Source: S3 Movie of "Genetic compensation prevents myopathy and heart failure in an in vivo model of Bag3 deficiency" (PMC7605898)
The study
The authors made a zebrafish line with a CRISPR/Cas9-induced 19-nucleotide deletion in bag3, a gene linked in humans to heart and skeletal muscle disease. They examine heart and muscle structure and function in these embryos, with and without morpholino knockdown of other genes.

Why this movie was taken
It is one of a set of touch-evoked assays comparing genotypes and injections. The embryos are homozygous bag3 mutants (bag3-/-) injected at the one-cell stage with a splice-blocking morpholino against bag2, another Bag family gene. The assay was done at 72 hours post fertilization. Single brightfield view with no fluorescent marker: about a dozen embryos lie in a dish, and the dark pointed object is the needle used to touch them. In this assay an immediate, straightforward flight is scored as adequate; no movement or a delayed or incomplete response is scored as inadequate. Assay movies last 10-30 s; the exact frame interval and scale are not given.

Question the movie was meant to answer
How, if at all, do these embryos respond when touched by the needle?

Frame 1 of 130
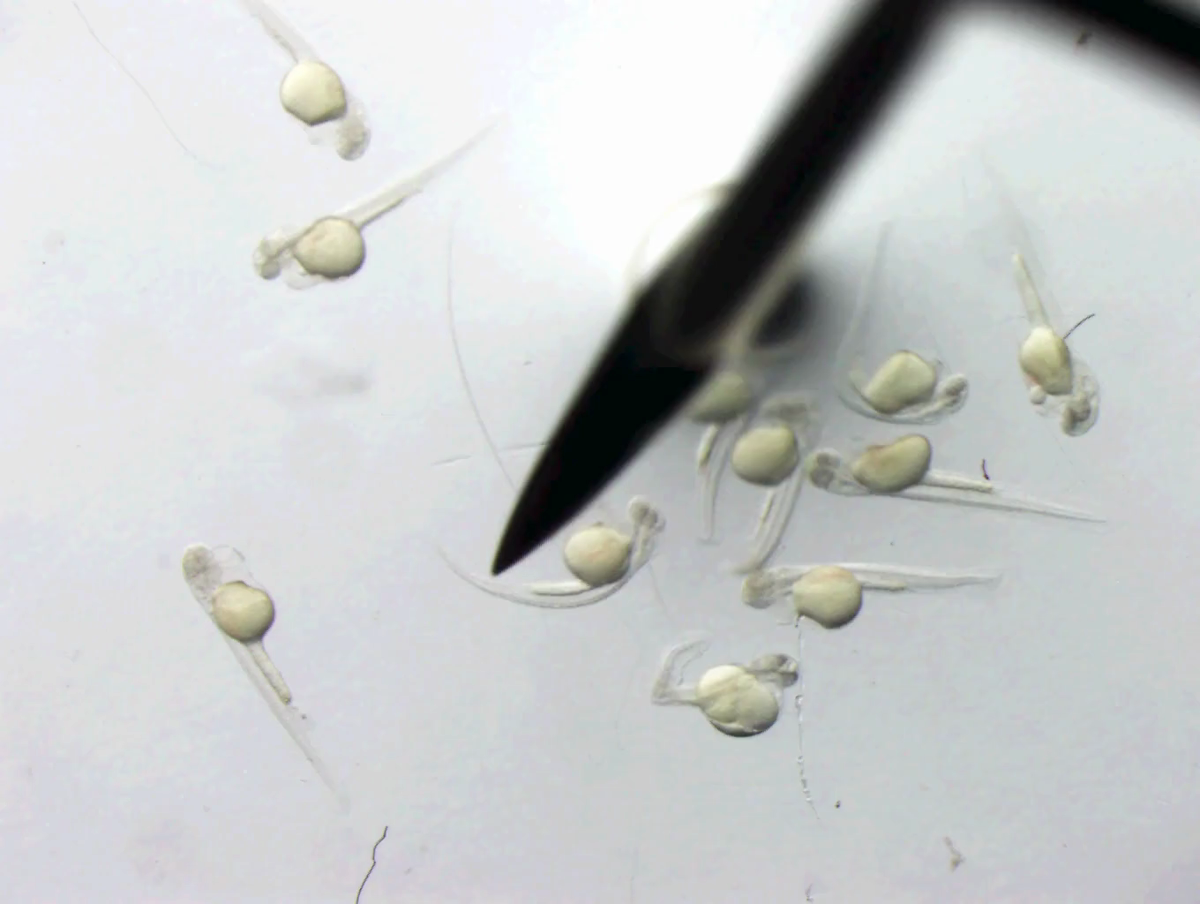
These zebrafish embryos carry a reflex that links skin touch to trunk muscle. In normal larvae, Rohon-Beard neurons sense touch on the trunk and tail, and trigeminal neurons sense it on the head. They excite hindbrain and spinal circuits, including the Mauthner cells for fast escapes. Motor neurons then release acetylcholine onto the segmental muscle, and a healthy 72-hour larva bends and swims off within a fraction of a second.

The needle probes that whole chain. The suspected weak link is muscle: Bag3 works with Hsp70 to clear strain-damaged proteins at the Z-disc, and knocking down bag2 asks whether a related co-chaperone supports the fibres when Bag3 is missing.

The embryos already look ill before any response can be judged. Yolks are large and round and heads small for this age, while clear, swollen spaces beneath several heads suggest pericardial oedema and so poor heart function. Some trunks are curved, and one tail is sharply kinked. The near-absence of pigment may simply reflect chemical treatment to keep them transparent. The needle tip lies beside the tail of one curved embryo, but a single frame cannot show contact or movement. Developmental delay or morpholino toxicity could also weaken the reflex.

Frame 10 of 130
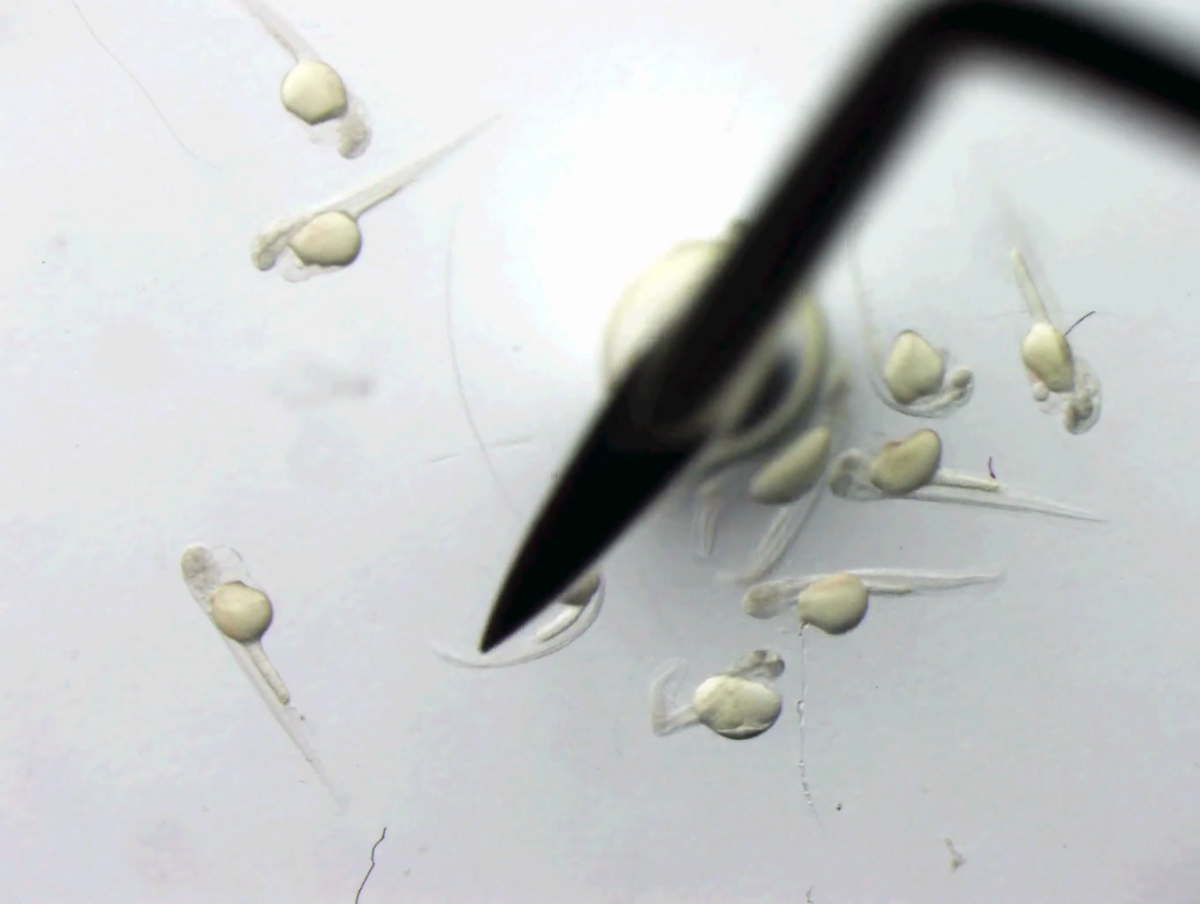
The touched embryo answers the needle with one brief bend but no escape. While the tip rests beside its tail and hardly moves, the embryo blurs for a single frame (5): its trunk curls into a tight C and its head swings behind the yolk. One frame later the tail re-extends along a new line, its end displaced by more than a yolk diameter, while the yolk shifts only about a third of one. Sideways pushing cannot explain this with the tip still, though a small downward press can't be excluded. Trunk muscle probably contracted, so touch, spinal circuit and muscle are at least partly connected.

A working reflex would follow such a bend with alternating tail beats that carry the larva away. None appear, and when the tip then moves onto the tail the body keeps its gentle curve. Weak fibres, a spinal rhythm that does not start, general illness or delayed development could each explain the missing swim.

The kinked-tail embryo, untouched, tilts around its yolk and refolds its tail in the same frame. It may have twitched too, or been stirred by moving water. The apparent stretching of yolks near the shaft is refraction at the bent water surface.

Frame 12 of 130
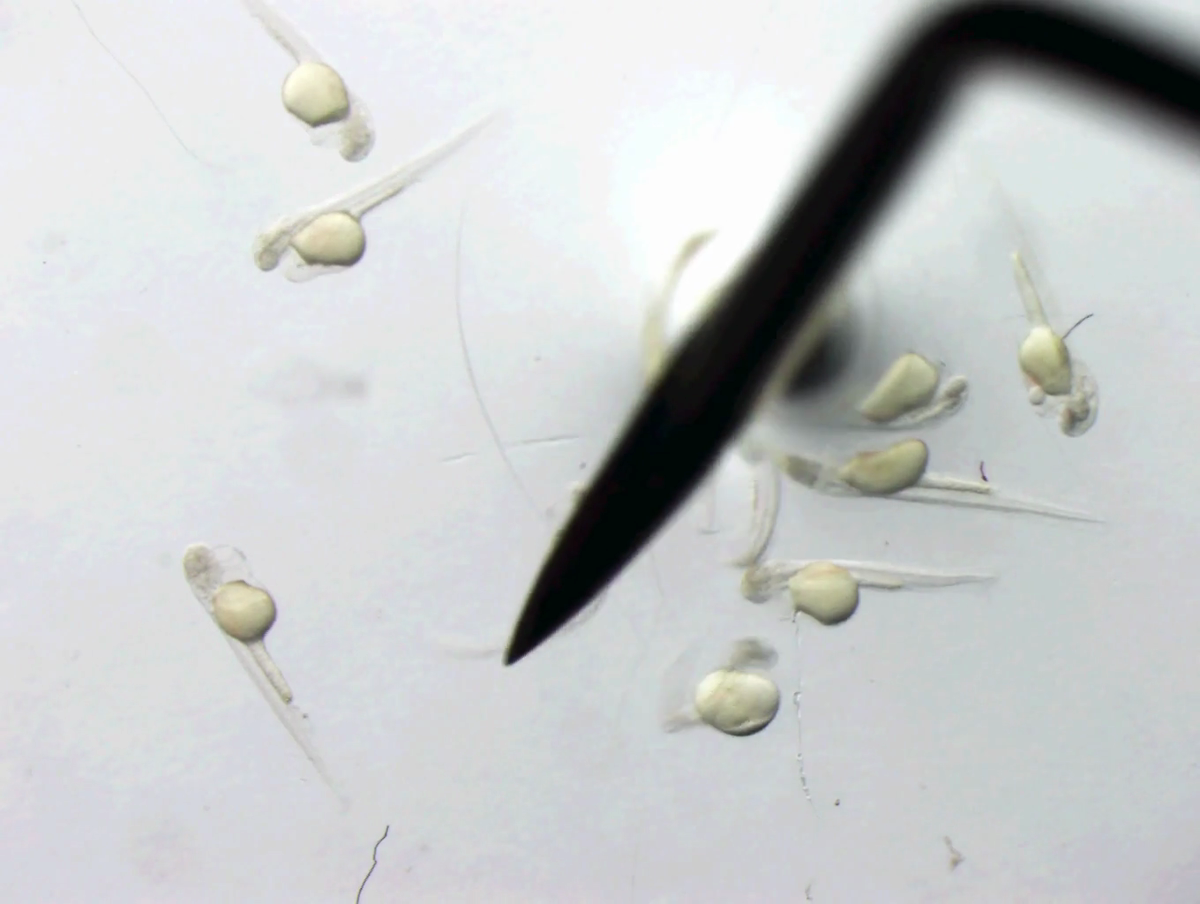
One untouched neighbour, the embryo with the sharply kinked tail, probably contracts its trunk muscle. Its head and tail smear out in the latest frame while its yolk stays sharp and in place, as expected if the body bends quickly around a heavy yolk. Drift or pushing would have moved the yolk too. If so, motor neurons and muscle in this embryo can still produce a fast contraction, so paralysis is not complete across the group. The twitch may be spontaneous or triggered by water movement from the needle, as no contact is visible. It carries the embryo nowhere, and a single blurred frame cannot show whether tail beats follow.

The touched embryo still does not flee. The needle shifts over it and hides most of its body, and its faint tail stays beside the tip. The tail's loss of contrast could reflect a weak movement or simply pushing. Other neighbours hold their posture; their apparent distortions follow refraction near the shaft.

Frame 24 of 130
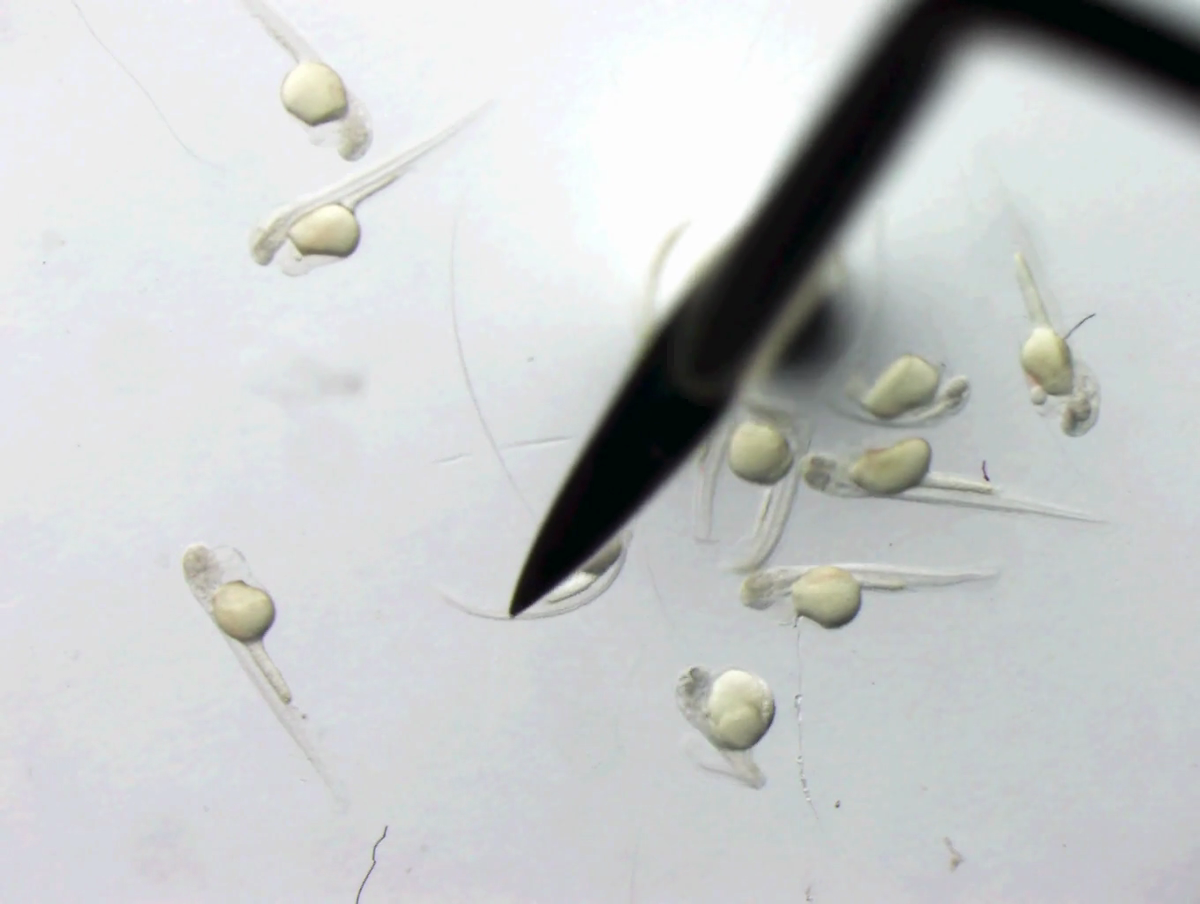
The kinked-tail embryo contracts repeatedly, and each contraction turns its body without carrying it away. After the first smear, its head and tail come into focus further round the yolk. They smear a second time five frames later (17), settle and hold almost still, then jump round again in the last frame. The head has passed to the other side of the yolk and the tail lies nearly opposite, while the yolk barely moves. A single kick followed by coasting would slow smoothly; turning in separate jumps with pauses between them fits several brief bursts of motor neuron firing. Nearby embryos do not rotate, so a general water current is unlikely. No alternating tail beats are visible, so its muscle, or the spinal circuit driving it, probably does not sustain the rhythm needed for swimming.

The touched embryo does not bend again. Its trunk and tail keep the same gentle curve, and the tail shifts along with the needle tip, as expected from passive dragging and refraction. Its earlier brief bend makes complete loss of touch sensation unlikely; habituation, weak force or a failed swimming rhythm could each keep it in place now.

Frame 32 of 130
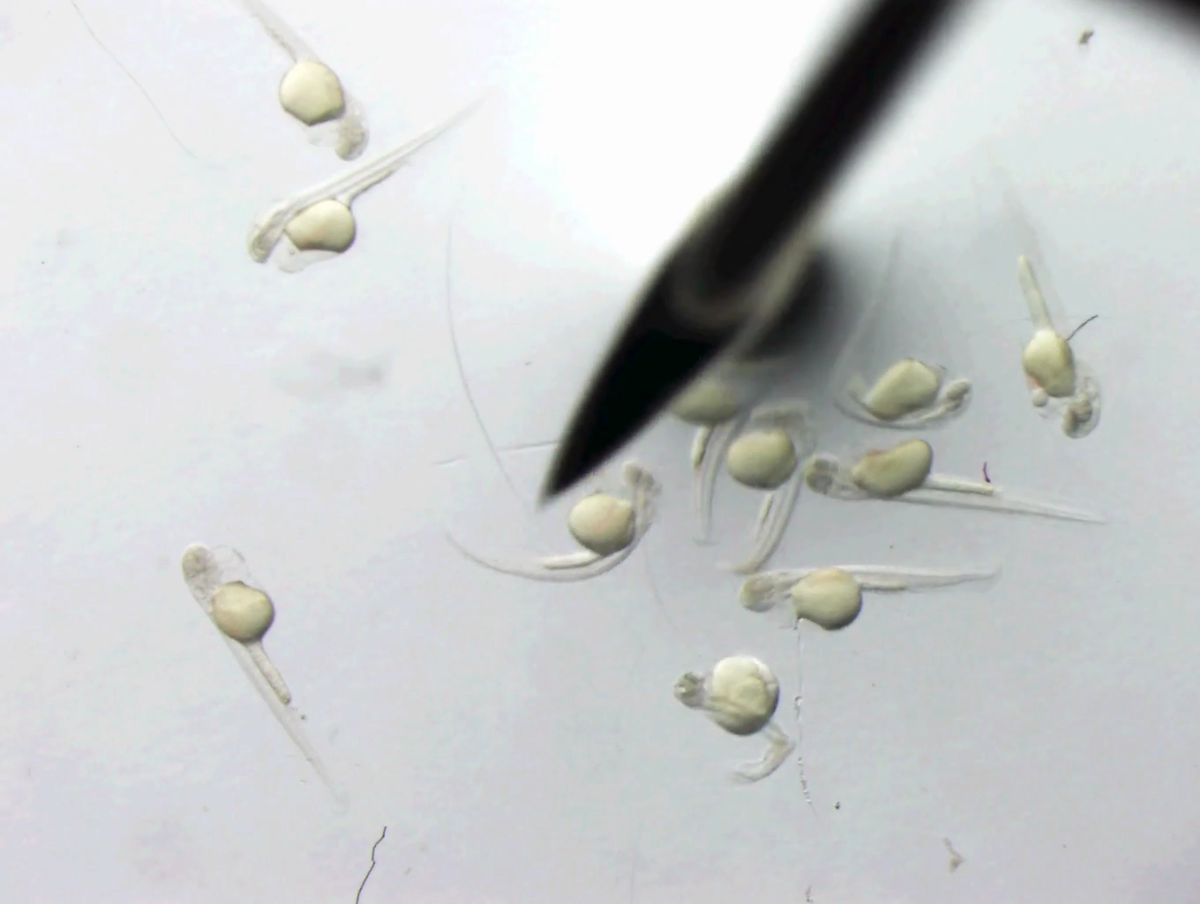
The kinked-tail embryo contracts its trunk yet again, still without swimming. After only small shifts, its head and tail blur together for one frame (28) and the folded tail is flung out nearly straight while the yolk stays in place. The body then settles with the trunk rolled across the yolk and the tail bent on the other side. Repeated fast movements with no needle contact strengthen the case that nerve and muscle can still produce brief twitches in this embryo. They may be spontaneous, or set off by water movement. No train of tail beats follows, so either the swimming rhythm is not sustained or the force is too weak to carry the large yolk on a bent body.

The touched embryo makes no further bend as the needle lifts away and uncovers its head and yolk. It keeps the same curved posture and shifts a little in the direction of the withdrawing tip, as a passively dragged body would. Release from the needle rules out pinning as the reason it stays put now. Its single early bend argues against complete sensory loss, but not against habituation, weak muscle or general illness.

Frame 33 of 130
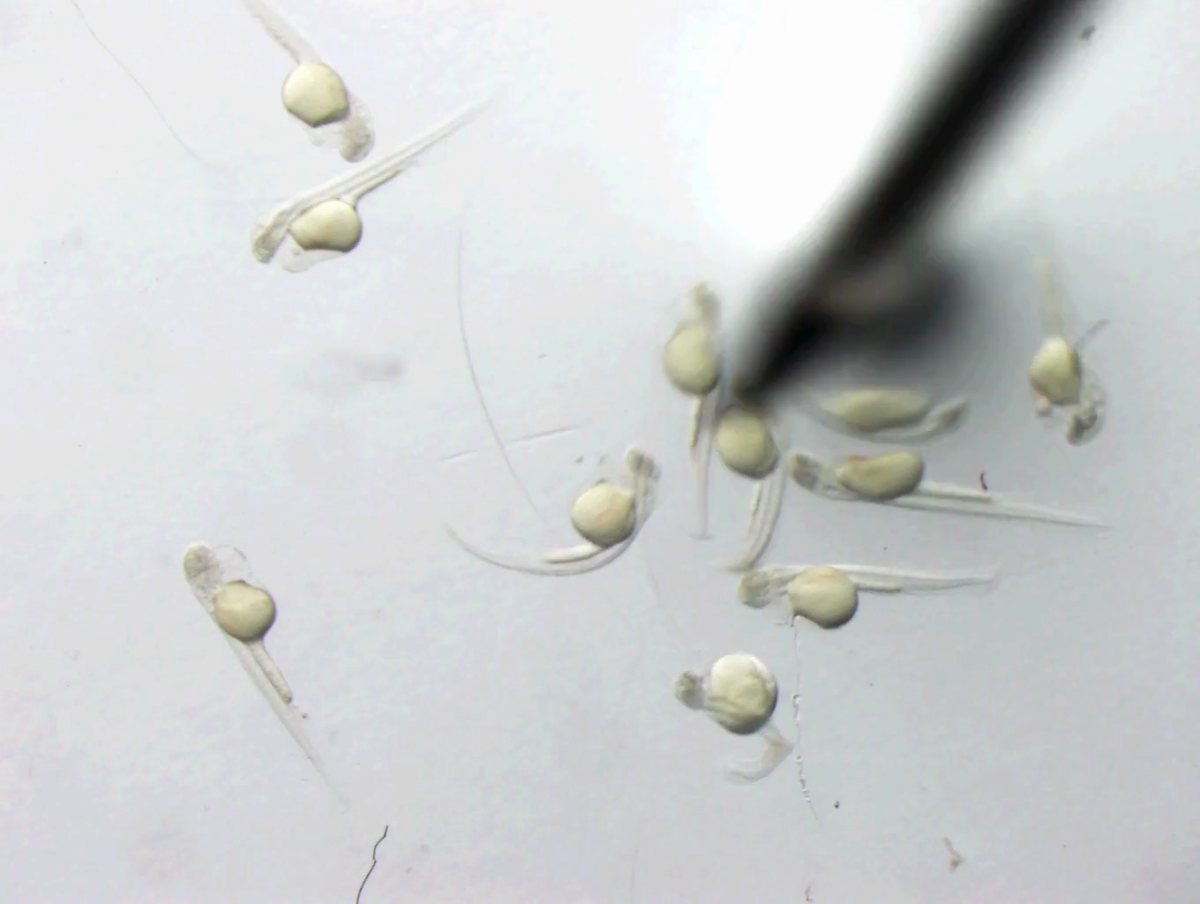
The first touched embryo still makes no delayed escape, even though the needle has now left it completely. Its head, yolk and long curved tail hold nearly the same posture, with no bend or tail beat, so neither contact nor release has visibly triggered the swimming circuit. A late response can't yet be excluded.

The needle now begins a second test, its tip reaching the head of an embryo in the nearby cluster. Touch there would normally excite trigeminal neurons, and through them hindbrain escape neurons, rather than the Rohon-Beard cells tested on the tail. This embryo's trunk and tail show no C-bend, but the tip is out of focus, so contact is uncertain and it is too early to score. Its slight yolk shift could be refraction or pushing.

The neighbour uncovered by the needle also lies with its trunk nearly straight. The kinked-tail embryo's tail looks fainter but stays bent, too little to call another twitch.

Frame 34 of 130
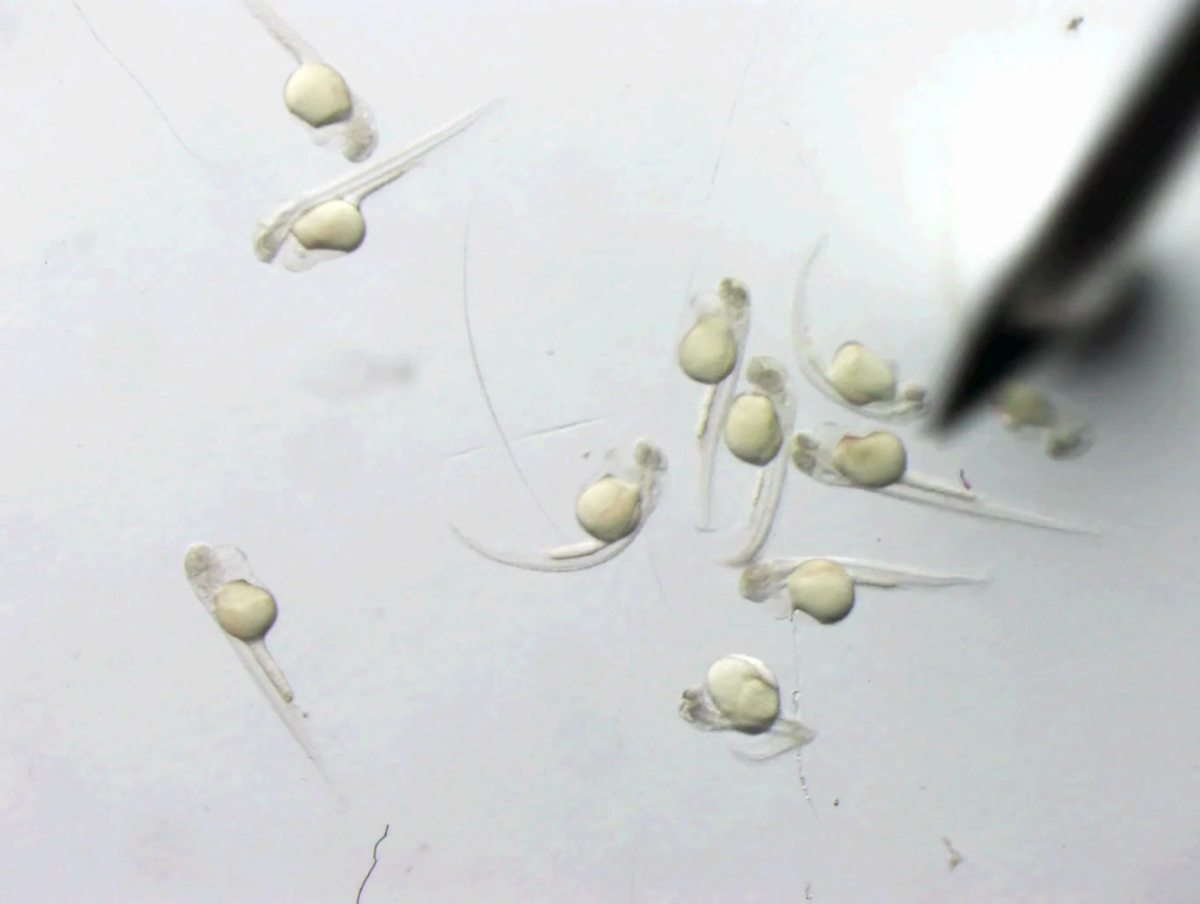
The second embryo approached by the needle makes no visible escape. With the tip gone, its head and yolk are uncovered and its trunk and tail keep the same shallow curve, with no C-bend or flight. If the tip did touch the head, the trigeminal-to-hindbrain route also failed to produce swimming, as tail touch did earlier. Contact was never clear, though, so this is only a probable failure.

The needle now lies between two more embryos, its tip close to the head of one whose trunk proves strongly curved. Its stretched look in the last frame was refraction, so this is no new bend. Neither embryo visibly flees yet.

The kinked-tail embryo's head and tail turn slightly in the same direction around a stationary yolk, probably another weak contraction or late settling, still without swimming.

A reddish patch at the front of one yolk, beside a clear swollen space, may be pooled blood, which would fit poor heart pumping and general weakness.

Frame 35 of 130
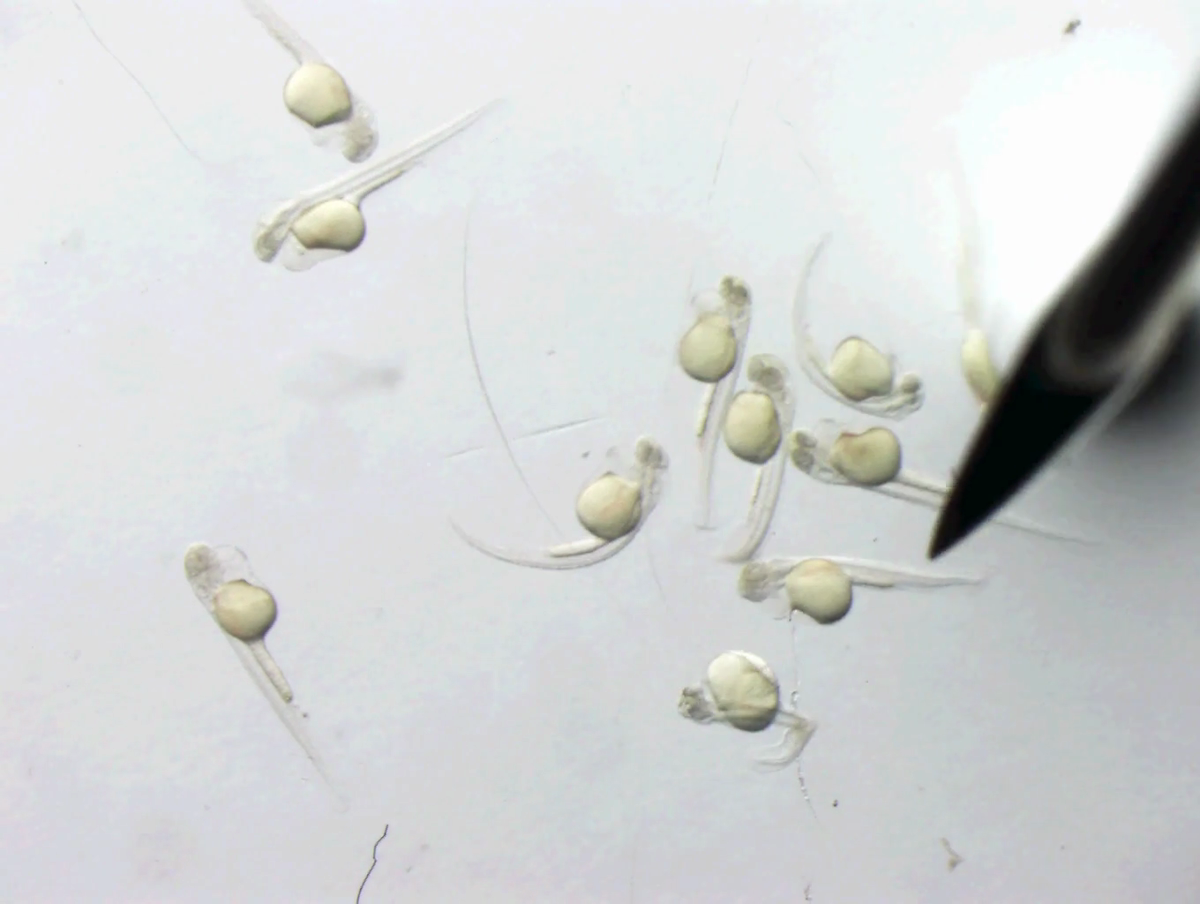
The strongly curved embryo still makes no escape after the needle tip passed close to its head. Its trunk keeps the same bend and its head and yolk stay in place, so there is no C-start and no delayed swim. Contact was not clear, so this counts only as a probable second failure through the head-touch route.

The needle now crosses the trunk and tail of the neighbour with the reddish patch, where Rohon-Beard neurons would carry the touch signal. Its body stays straight on both sides of the shaft, and its slight shift is small enough to be refraction or a nudge. The tip also nears the tail of the next embryo, which holds still.

The kinked-tail embryo, untouched, shifts its tail further around while its yolk stays put. Another weak contraction or continued settling would both fit. If it is a contraction, its motor system can still bend the tail but produces no propulsion.

